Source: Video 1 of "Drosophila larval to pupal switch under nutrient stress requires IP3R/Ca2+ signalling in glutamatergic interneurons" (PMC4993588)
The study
The authors ask how the nervous system of Drosophila larvae takes part in becoming a pupa when dietary protein is missing, and test the role of the IP3 receptor (gene itpr), a channel that releases calcium from internal stores, in particular neurons.

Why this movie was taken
It is the control recording, to be compared with the same test in itpr mutants. Third-instar larvae were kept on a protein-deprived diet (sucrose and agar; 18 h in the matching experiment), then the brain was dissected out and imaged live in saline. Glutamatergic neurons of the mid-ventral ganglion (VGN6341 driver) express the calcium sensor GCaMP6m, brighter when calcium rises. The display appears pseudo-coloured, from blue (low) to warm colours (high); no colour scale is given. Carbamylcholine (CCh), a drug that activates muscarinic acetylcholine receptors, is added during the recording; a green flash marks the addition. Single panel, one confocal plane, 20x objective, a frame every 4 s; printed clock 0 to 760 s. No scale bar.

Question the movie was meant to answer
Does calcium in these neurons change after CCh is added, and if so when, in which cells and for how long?

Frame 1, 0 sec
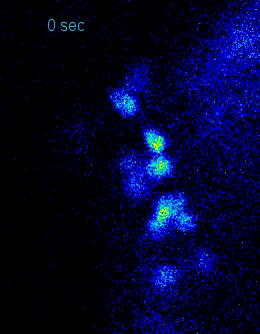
These are glutamatergic neurons of the larval mid-ventral ganglion, still embedded in an excised brain from an animal deprived of dietary protein. Their cell bodies lie in a loose row in what is probably the cortex of the ganglion. The fainter, diffuse GCaMP6m signal beside the row probably comes from their neurites in the neuropil or from cells out of focus.

In insects much excitatory input is cholinergic. Muscarinic receptors of the Gq type activate phospholipase C, which makes IP3; IP3 opens the IP3 receptor on the endoplasmic reticulum, releasing stored calcium into the cytosol, and store emptying can then draw in calcium from outside. CCh will test whether that route works in starved animals with a normal itpr gene. Because the circuit is largely intact, CCh could also excite other neurons that then drive these.

No drug has been added yet, so the neurons are at baseline. Roughly eight to ten somata are discernible, and they differ: a few in the middle of the row give moderate signal, their neighbours are barely above background. This may reflect different resting calcium, but driver strength or depth relative to the single focal plane could explain it equally well, so each cell's own later change is what matters.

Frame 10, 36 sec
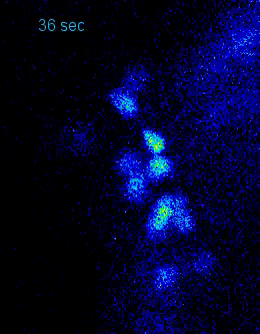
The neurons stay at rest: over these 36 s no soma shows a calcium rise beyond frame-to-frame noise, and the ranking of stronger and weaker cells holds. There is no sign yet that CCh has been added, so this is the baseline each cell will be judged against.

The steadiness suggests that these somata receive little strong phasic drive in the excised brain, and that neither spontaneous store release nor bursting is producing large calcium transients in them. Single spikes or brief events confined to neurites could still be missed, given one frame every 4 s and the weak signal from the neuropil side.

One dim soma beside the central pair looks slightly stronger and more compact by the end, while the diffuse signal near the row is a little weaker. Such small, opposite changes fit a slight shift of the tissue through the focal plane at least as well as any change in calcium.

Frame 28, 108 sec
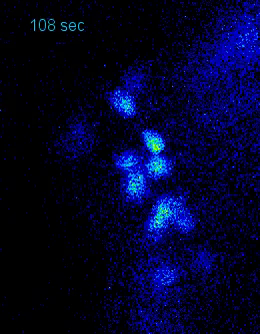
The neurons are still at rest: through 108 s no soma produces a distinct calcium transient, and no flash marking CCh addition has been seen. Nearly two minutes of quiet make it less likely that these cells have large spontaneous oscillations with a period shorter than that, so a later abrupt rise would be easier to attribute to the drug.

The one slow trend is a divergence. The two dimmer somata beside the central pair gain a little signal and definition, and the isolated soma away from the row begins to emerge. The central pair, the cluster just below with its fainter partner and the diffuse neuropil-side signal all weaken slightly. A small rise in resting calcium in the gaining cells is possible, but gradual, opposing changes in adjacent structures again favour slow tissue drift through the focal plane. A convincing CCh response will have to exceed this creep, and ideally appear in several cells at once.

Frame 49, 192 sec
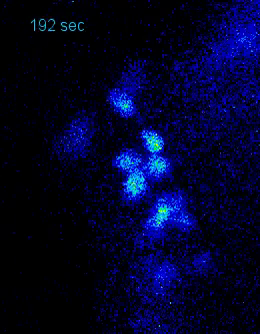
The neurons remain at rest: no soma produces a distinct calcium transient between 108 and 192 s, and no flash marking CCh addition has been seen. With over three minutes of excision and imaging, their signals neither climb together nor fade together. This argues against progressive calcium overload from damage and against strong bleaching. Presumably calcium pumps on the plasma membrane and endoplasmic reticulum are balancing any leak, although the movie does not measure store content.

The slow divergence noted earlier continues. The lower of the two once-dimmer somata beside the central pair gains a little more and now roughly matches that pair, and the faint, isolated soma away from the row also strengthens slightly. Meanwhile the diffuse neuropil-side signal and the dim soma at the far end of the row weaken. Slow tissue drift through the focal plane still explains this mixed pattern best, but a modest cell-specific rise in resting calcium cannot be excluded.

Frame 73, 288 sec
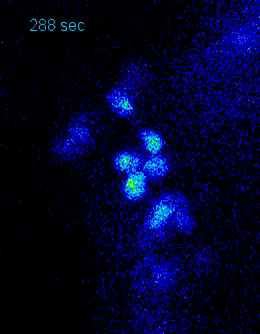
The neurons are still at rest nearly five minutes into the recording: no soma produces a distinct calcium transient between 192 and 288 s, and neither a flash nor a shared change suggests that CCh has acted. Calcium entry or leak and its removal therefore appear to stay roughly balanced in these starved neurons, without regenerative store release large enough to see in the somata.

The slow divergence goes on. The lower of the two once-dimmer somata is now the strongest of its group, its companion has gained slightly, and the isolated soma away from the row is a little better defined. Over the same period the lower cell of the central pair and the cluster just below weaken, and a small faint soma farther down the row nearly disappears. Gains on one side of the group matched by losses on the other again point to tissue tilting or drifting through the focal plane, more than to shared calcium signalling.

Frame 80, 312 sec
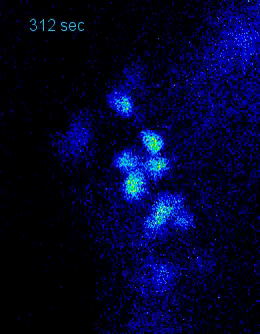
CCh has now been added, between 300 and 304 s, where the flash marks it, and by 312 s the central pair shows the first small calcium rise. Both its cells step up together, by several times their usual flicker, and the fainter partner of the cluster and the nearer cell of the pair beyond the central group gain a little. The strongest soma and its companion do not yet rise. This is probably the foot of a response, though one frame cannot prove it.

A separate, smaller change came first. At 300 s, around the time of addition, the isolated soma away from the row drops in a single frame and stays lower, while the cluster gains slightly. Opposite changes like these, roughly reversing the earlier drift, suggest that adding fluid nudged the tissue in depth, so small steps here need caution.

A lag of about 10 s would not be surprising: CCh must diffuse into the ganglion before receptors can drive IP3 production and store release, or before excited presynaptic cells can recruit these neurons. A sustained rise shared across somata would distinguish a response from movement.

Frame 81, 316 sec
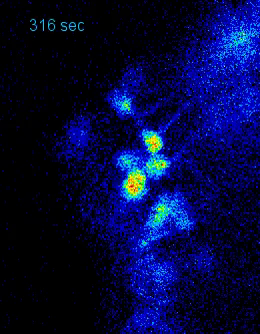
The neurons have begun a large calcium rise, 12 to 16 s after CCh was added. Within 4 s the upper cell of the central pair and the strongest soma brighten markedly, while the pair's lower cell and the cluster below gain less. The companion soma and the isolated one stay about level, so recruitment is uneven. The small step in the central pair at 312 s now looks like the foot of this rise.

The neuropil-side signal climbs in the same step, and a thin process appears between the upper central soma and the neuropil, probably its primary neurite filling with calcium. A second process appears on the cluster's far side, which changes the cluster's outline. Insect neurons receive their synapses on neurites, so excitation there, direct or relayed by other CCh-activated neurons, could raise somatic calcium through voltage-gated entry as well as IP3-driven store release. This frame interval cannot show which compartment led.

The cell bodies hold their position during the step, and the gains are widespread with little loss, so calcium rather than movement explains it.

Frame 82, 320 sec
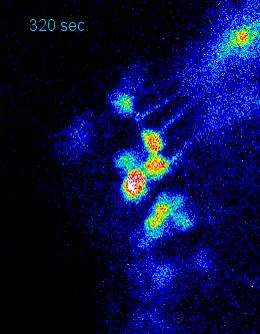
The calcium rise is spreading and strengthening across these neurons. In 4 s the lower central cell catches up with the upper one, the cluster below climbs with its fainter partner, and the strongest soma reaches the top of the display scale, so further increases there could be hidden. The nearer cell of the pair beyond the central group climbs too. The companion soma gains only slightly, and the two faint distal cells rise a little from a low start. The isolated soma barely changes. These weaker cells may respond less, or lie too far out of focus to tell.

Calcium is also rising in the neurites. Three thin, roughly parallel processes now run toward the neuropil, two of them from the central pair, and a compact focus on the neuropil side brightens strongly. With the somata holding position, this makes drift an unlikely explanation.

Near-simultaneous recruitment of several cells and their neurites suggests a shared drive. Muscarinic IP3 signalling could supply it within each cell, but so could CCh-excited inputs that depolarise them all and open voltage-gated calcium channels. This control alone cannot separate these routes.

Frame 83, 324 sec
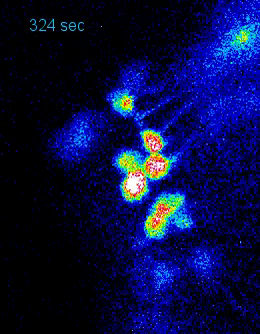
The calcium response is now splitting by compartment: these neurons' cell bodies keep loading while their neurites are already falling back. Both central somata join the strongest one at the top of the display scale, and the cluster climbs further. By contrast, the compact neuropil focus dims and the thin processes fade, the lower central cell's keeping mainly a stub next to its soma.

This order fits a brief burst of excitation and calcium entry in the neurites. Thin processes clear calcium quickly because of their high surface-to-volume ratio, whereas somata fill and empty more slowly. IP3-driven store release could also be prolonging the somatic rise. A slight focus change might dim fine processes too, so one 4 s step is not decisive.

Recruitment is also widening. The isolated soma now rises, the companion soma steepens sharply, and the nearer cell of the pair beyond the central group and one faint distal cell keep climbing. At least some apparent non-responders were therefore late, perhaps because drug or synaptic drive reached them later. The other distal cell and the cluster's faint partner have stopped rising, in step with the neuropil rather than with the somata.

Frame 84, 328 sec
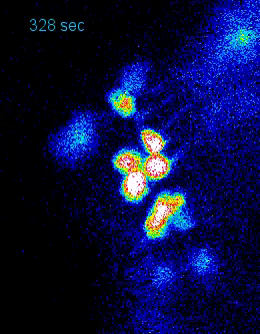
The somata are still gaining calcium 12 s into the response, while their neurites continue to empty. The companion soma, a late starter, now climbs steeply to near the top of the display scale, the main cluster gains throughout, and the nearer cell of the pair beyond the central group keeps rising. Both central somata fill further into saturation, which hides their true peaks. The thin processes are reduced to faint traces and the neuropil focus is weaker again, so the split seen at 324 s has lasted a second step. A focus change is less likely because the somata stay sharp, though it could still hide such fine processes.

GCaMP6m usually rises in well under 4 s, so sensor lag alone should not explain the continued climb. The cell bodies are probably still receiving calcium, from IP3-driven store release, store-operated entry or continued depolarisation.

Recruitment remains graded: the isolated soma and one faint distal cell rise, the other distal cell is about level, and the cluster's faint partner already falls. That partner follows the neurites' time course, so its signal may come partly from processes or out-of-focus neuropil.

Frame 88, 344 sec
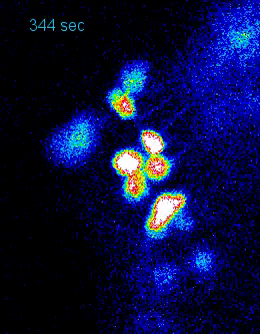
The neurons are now falling out of step: some have begun to clear calcium while their immediate neighbours are still loading. The strongest soma, among the first to respond, comes off the display ceiling after 332 s and declines steadily, and the lower central cell follows from about 336 s. The companion soma, touching the strongest one, instead climbs into saturation, and much of the cluster keeps gaining. The upper central cell started as early as the strongest soma yet stays saturated, so start time alone does not set duration.

Sharp, stationary outlines make drift a poor explanation. CCh is presumably still present, so the early declines probably reflect each cell's balance of pumping, IP3 receptor inactivation, receptor desensitisation and remaining synaptic drive. Declines over roughly 10 s are probably slower than GCaMP6m's own decay.

Beyond the central group, the nearer cell of the pair peaks high on the scale at about 336 to 340 s and turns, while its farther partner is still rising. The isolated soma levels off near 340 s. The neuropil focus keeps weakening slowly.

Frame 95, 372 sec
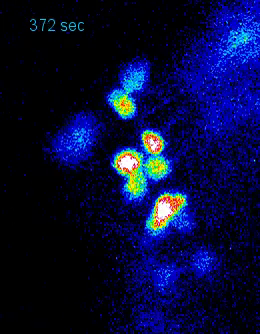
The response has passed its peak across the population, and every soma that can be followed clearly is now losing calcium. The staggered peaks seen at 344 s have merged into a shared, gradual decline. The strongest soma and the lower central cell, the first to turn, fall furthest, to mid-scale. The upper central cell comes largely off the display ceiling by about 364 s, and the saturated cores of the companion soma and cluster shrink. The pair beyond the central group, the isolated soma and the faint distal cells also weaken.

Outlines stay fixed and the long baseline showed little bleaching, so removal by plasma-membrane and endoplasmic reticulum pumps now probably exceeds release and entry. The main somata nevertheless remain well above rest nearly a minute after onset, far longer than GCaMP6m's own decay, suggesting some residual IP3-driven release, store-operated entry or synaptic drive. No cell fires a second transient, so this looks like one prolonged rise rather than oscillation. The neuropil-side signal changes little, with its focus only slightly weaker.

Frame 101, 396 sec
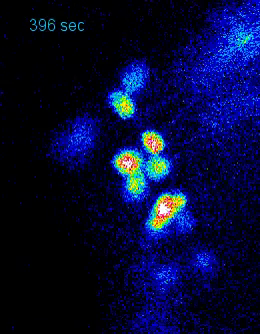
The neurons are still clearing calcium, but more slowly and unequally, about 80 s into the response. The late-peaking cells now account for most of the loss: the saturated cores of the companion soma and cluster keep shrinking, the upper central cell eases down, and the nearer cell of the pair beyond the central group loses its peak. The strongest soma and lower central cell, which turned first, fall more slowly than before but have not stopped. The strongest soma keeps only part of its rise above its level before CCh, while the lower central cell keeps more.

A quick drop followed by a slow tail could mean that an early pulse of release or entry has ended while a smaller influx persists. Store-operated entry, residual IP3-driven release or continuing cholinergic drive could each supply it. Extrusion also slows as calcium falls, so a long tail alone does not prove continued influx.

The isolated soma loses about half of what remained of its rise, while the distal cells and neuropil focus stay about level. No new transient appears, consistent with one prolonged response.

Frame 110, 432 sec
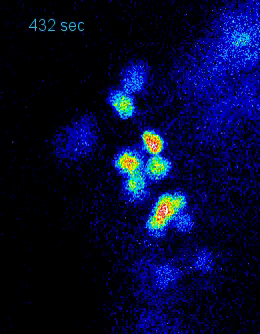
The neurons are still clearing calcium nearly two minutes into the response, and the main difference between cells is now how well each holds its remaining signal. The companion soma falls most: its saturated core is gone by about 412 s and it drops below the upper central cell. The cluster's core also shrinks steadily. The upper central cell, among the first to respond, stays near the top of the scale with little change, while the lower central cell is about level at mid-scale.

A cell that rose early yet holds high beside neighbours that are declining suggests cell-specific differences in continuing entry or release, or in pumping, rather than a uniform washout or loss of the drug. Higher sensor expression could exaggerate its absolute brightness.

Recovery is nearly complete in others. The strongest soma slips to just above its level before CCh, and the isolated soma reaches about its own. The nearer cell of the pair beyond the central group declines but stays well raised. The distal cells stay about level. No second transient appears, so one prolonged, unevenly decaying response remains the best reading.

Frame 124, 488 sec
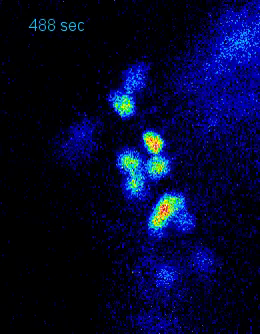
These neurons are now separating into cells that have recovered and cells that have not, almost three minutes after the response began. The strongest soma, one of the first to peak, is back at about its level before CCh. The companion soma, a late peaker, loses most, dropping quickly until about 475 s and then more slowly, and it keeps only a small part of its rise. The isolated soma has faded slightly below its own earlier level.

The lower central cell and the nearer cell of the pair beyond the central group instead hold nearly steady at mid-scale, clearly above where they were before CCh. The upper central cell and the cluster come just off the display ceiling but remain highest and still decline, so the upper cell's hold at 432 s was only a slowing.

A pulse of release or entry that ends at different times explains the recovered cells. In the others a smaller, sustained calcium supply or slow extrusion may follow. Part of the difference could be depth: the cells that stay high are mostly those that faded before CCh, as if the tissue had tilted partly back. There is still no second transient.

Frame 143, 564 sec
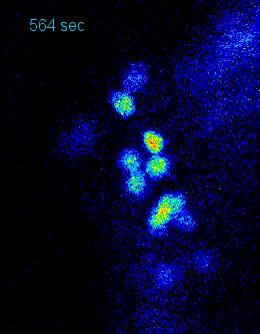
The companion soma completes its recovery during these 76 s, and only part of the group still holds raised calcium more than four minutes after the response began. The companion falls to about its level before CCh, joining the strongest soma, which stays there. The cluster also loses clearly, its high core thinning gradually, and the upper central cell eases. The lower central cell and the nearer cell of the pair beyond the central group stay level, well above their signal before CCh. None fires a second transient.

Full recovery in two neighbouring cells means that CCh, even if still present, does not hold calcium up in every responder. In the cells that remain raised, CCh could sustain low-level IP3 production, store-operated entry or cholinergic drive, or mitochondria could be returning calcium slowly. A small change in depth could also make in-focus cells look brighter, so the level tails need caution; the continuing declines are easier to read as calcium clearance.

The farther cell of the pair fades slightly, and the neuropil signal sinks without renewed neurite activity. That argues against another strong burst of input, though fine processes could be missed.

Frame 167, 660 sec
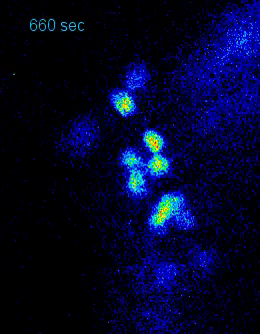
These neurons have nearly stopped changing almost six minutes after the response began, some at rest and some still raised. Over these 96 s the upper central cell and the cluster, the highest cells, ease slightly. The strongest soma and its companion stay about level, close to where they were before CCh. The lower central cell is also level but well above its earlier signal, and the nearer cell of the pair beyond the central group gains slightly.

Levelling off above rest in some cells could mean a sustained calcium supply almost balanced by pumping, through store-operated entry or persistent CCh drive. However, a slow gain so long after the pulse, in one cell among steady or falling neighbours, is hard to explain as clearance. It fits a small shift in depth or a rising resting level in the ageing explant, and either could contribute to the other raised cells. Washing out CCh or removing external calcium would help to separate these.

One faint distal cell weakens slightly, and neither a second transient nor renewed filling of neurites appears.

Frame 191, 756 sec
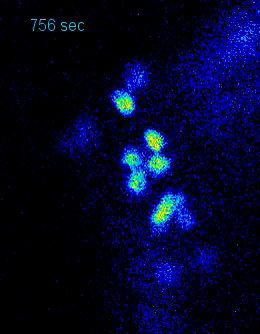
The neurons change little over these last minutes, more than seven minutes after the response began. The upper central cell, its lower partner, the cluster and the nearer cell of the pair beyond the central group stay above their signal before CCh, while the strongest soma and its companion remain close to theirs. No second transient or renewed neurite filling appears. The whole field slips slightly sideways, so small differences between cells mean little.

In these starved control neurons, calcium therefore rises 12 to 16 s after CCh is added and peaks within about half a minute of that rise. It then returns fully in some somata and only partly in others; the faint cells respond weakly. The incomplete recovery may reflect continuing receptor drive or store-operated entry, but a depth shift or a raised resting level in the explant remains possible.

This recording does not show that IP3 receptors carry the response or that CCh acts directly on these cells. The itpr mutant comparison tests the former; blocking synaptic transmission would help test the latter.

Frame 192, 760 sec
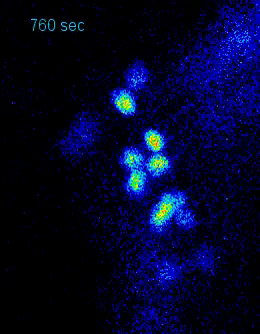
The neurons do not visibly change in this last 4 s step: the somata keep their levels and their ranking. Any difference in their cores is no more than frame-to-frame flicker, and neither the neurites nor the neuropil signal shows a new rise.

The recording therefore ends with the population divided. The strongest soma and its companion are close to their signal before CCh, while the central pair, the cluster and the nearer cell of the pair beyond the central group are still above theirs, 444 s after the clear rise at 316 s. In those cells supply and removal of calcium may be nearly balanced, but a shift in depth or a new resting level in the explant would look much the same, so 444 s is not a measured duration of the drug response. For the comparison with itpr mutants, the early rise and the late level are best judged separately: the first is abrupt and shared, the second slow and open to drift.

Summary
These glutamatergic neurons of the mid-ventral ganglion, in a brain from a protein-deprived larva, kept somatic calcium low for five minutes, with slow tissue drift but no transient. CCh was added between 300 and 304 s. The central pair stepped up slightly at 312 s, and from 316 s calcium rose steeply in several somata, thin neurites and a neuropil focus. Neurites and neuropil peaked at about 320 s and fell while somata kept loading; three somata and part of the cluster had saturated the display by 328 s. Somatic peaks were staggered to about 344 s, and a shared decline followed by 372 s. The strongest soma was back at its level before CCh by about 488 s and its companion by about 564 s. The central pair, the cluster and the nearer cell of the adjoining pair ended above theirs. Muscarinic signalling through IP3, store release and calcium entry could produce this pulse, as could CCh-excited presynaptic neurons; this control does not separate them. Later work from the same laboratory places muscarinic receptors on these neurons and finds that their calcium responses to amino acid withdrawal need that receptor, the IP3 receptor, STIM and Orai (PMC6246885).

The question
Yes, calcium rises after CCh. Timing: a small foot 8 to 12 s after addition, the clear rise 12 to 16 s after, and somatic peaks at about 328 to 344 s. Cells: the central pair, the strongest soma, its companion, the cluster and the nearer cell of the adjoining pair respond strongly; the farther cell of that pair, the isolated soma and the distal cells respond weakly. Duration: from the 316 s rise, signals fall halfway back in about 30 to 40 s in the strongest soma and lower central cell, just over a minute in the nearer cell of the adjoining pair, nearly two minutes in the companion, and over two minutes in the upper central cell and cluster; display saturation makes these rough. The late tail is unresolved. Those four structures exceed both 0 s and 312 s at the end, but in the matching itpr mutant recording some somata brighten slowly by a similar amount without any abrupt response, so drift or a changing resting level could contribute. That mutant recording shows no comparable rise after its flash. This fits a need for the IP3 receptor, but it is one brain of each genotype.

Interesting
1. The neurites peak at about 320 s and fade while the somata climb. Brief synaptic excitation may be followed by slower somatic store release, or thin processes may simply clear calcium faster. I am fairly confident of the order, as the cell bodies held position. Faster volumetric imaging, with tetrodotoxin or store depletion, would test this.

2. Touching somata follow different courses: the strongest soma peaks early and recovers first, its companion starts and peaks later but also recovers, and the upper central cell is still raised at the end. Receptor, pump or input differences could explain this. I am confident of the differences in the pulse, less of their size because of saturation, and least of the late levels. Unsaturated ratiometric imaging and repeated CCh pulses would show whether each cell's course is reproducible.

3. A compact neuropil focus brightens with the first somata and then fades, and the cluster's faint partner and one distal cell follow a similar course. The focus may be where neurites converge, or out-of-focus cells. I am unsure of its identity. Single-cell labelling with a synaptic marker, and CCh with synaptic transmission blocked, would help.

